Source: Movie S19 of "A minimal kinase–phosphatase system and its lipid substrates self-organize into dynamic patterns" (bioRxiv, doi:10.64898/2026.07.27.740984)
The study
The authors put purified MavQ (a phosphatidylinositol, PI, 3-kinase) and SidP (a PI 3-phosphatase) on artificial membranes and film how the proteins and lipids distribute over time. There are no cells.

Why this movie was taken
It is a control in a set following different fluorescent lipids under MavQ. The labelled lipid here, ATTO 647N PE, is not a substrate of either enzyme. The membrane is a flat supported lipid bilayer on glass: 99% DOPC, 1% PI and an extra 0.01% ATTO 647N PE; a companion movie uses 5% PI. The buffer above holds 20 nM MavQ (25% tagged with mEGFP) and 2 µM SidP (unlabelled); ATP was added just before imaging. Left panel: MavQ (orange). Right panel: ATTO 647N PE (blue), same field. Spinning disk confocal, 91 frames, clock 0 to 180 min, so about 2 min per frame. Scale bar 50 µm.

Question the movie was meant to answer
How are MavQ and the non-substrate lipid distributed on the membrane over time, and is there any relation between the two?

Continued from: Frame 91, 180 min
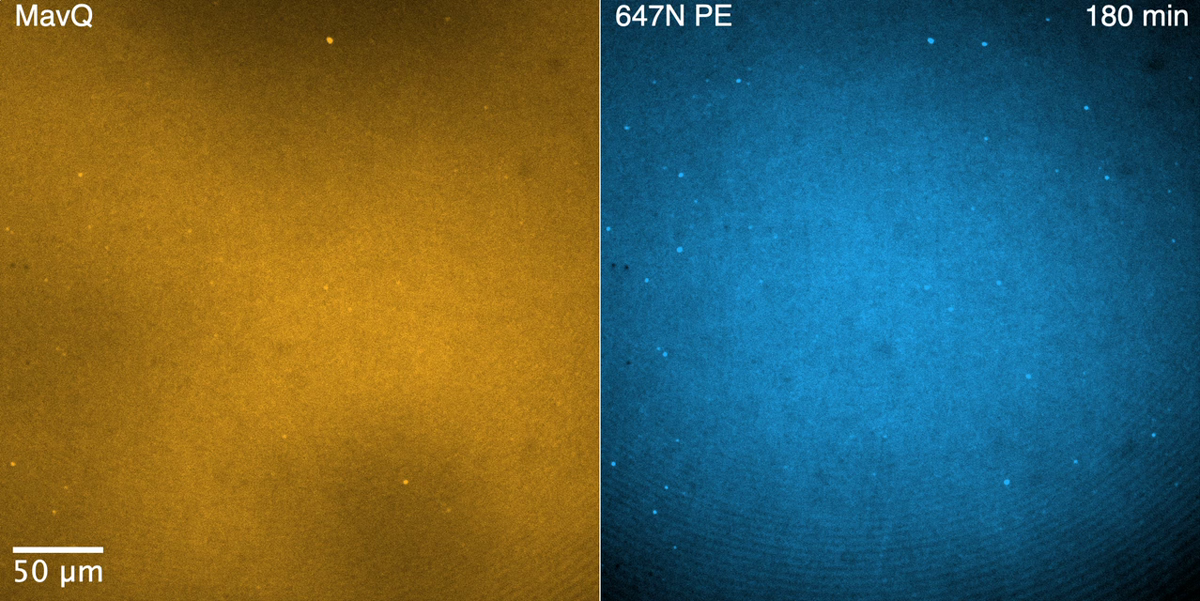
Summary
MavQ phosphorylates PI to PI3P and SidP reverses this. If MavQ binds its own product, as earlier work indicates, binding promotes more binding until SidP releases it. At 0 min MavQ is almost absent from the membrane. A faint wave sweeps the field by 8 min at tens of micrometres per minute and leaves spots, which strengthen into crescents and bands by 24 min. These travel more slowly, mostly at 5–8 µm/min, with a diffuse front where MavQ accumulates and a sharp rear where it detaches. From 48 to 68 min waves fuse, break and reconnect, and parts of their rears begin to stall. MavQ covers about a fifth of the field at 46 min and half at 92 min, when it forms a connected sheet perforated by MavQ-free holes, some moving and some stalled. The holes then slow and refill, and by 140 min the remaining detachment pulses start quickly but die within the sheet. By 180 min MavQ covers nearly the whole field, with only shallow depletions left. The balance therefore shifted from alternating binding and release towards binding. PI3P and SidP were not imaged, so the lipid side is inferred.

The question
MavQ is strongly and changeably patterned. ATTO 647N PE looks even at first sight, but with its illumination profile removed it is weakly excluded from MavQ-dense membrane: about 2–4% dimmer beneath strong bands, in step with them to within one 2 min frame. The 46 min frame shows this best; 68 and 92 min show it for the network and the holes. The relation holds until about 164 min, after which too little MavQ contrast remains, and saturation makes 0 min unhelpful. PE's early dimming came before strong binding and also occurs in companion movies, so it is separate. Since PE is not a substrate, the imprint is nonspecific, probably from crowding by bound protein or from protein gradients pushing lipid along. Min waves likewise displace unrelated lipid-anchored proteins (PMC6158289). Two companion movies at 1% PI help: labelled PC is excluded to a similar small degree, whereas labelled PI, carrying the same dye as that PC, is enriched beneath MavQ by several per cent. A general optical dimming by the protein layer would not give opposite signs. There is no bilayer loss or gross exclusion, and this movie says nothing directly about PI or PI3P.

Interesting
1. A lipid that neither enzyme touches still carries a faint, reversible negative of the wave. I am confident of the sign, less so of its exact size, because the display scale is uncalibrated. Raw intensities, and an inert protein bound at matched density, would separate simple crowding from transport by gradients.

2. The waves end in a MavQ-bound state. SidP activity may decline, or bound MavQ may become hard to release. The drift is clear here but not inevitable, since the companion with labelled PC, also at 1% PI, still has separate bands at 180 min. Simple ATP exhaustion fits poorly. Adding fresh SidP late, photobleaching MavQ to test exchange, and imaging a PI3P probe would separate the causes.

3. At the left edge, MavQ-free pulses recur about every 12 min around 140–152 min, then die near 100 µm into the field. A pacemaker outside the view may be sending pulses into membrane resistant to release. Confidence is moderate, as few cycles were seen. A wider field, faster imaging and repeat experiments would show whether a source exists and whether the resistant region recurs.

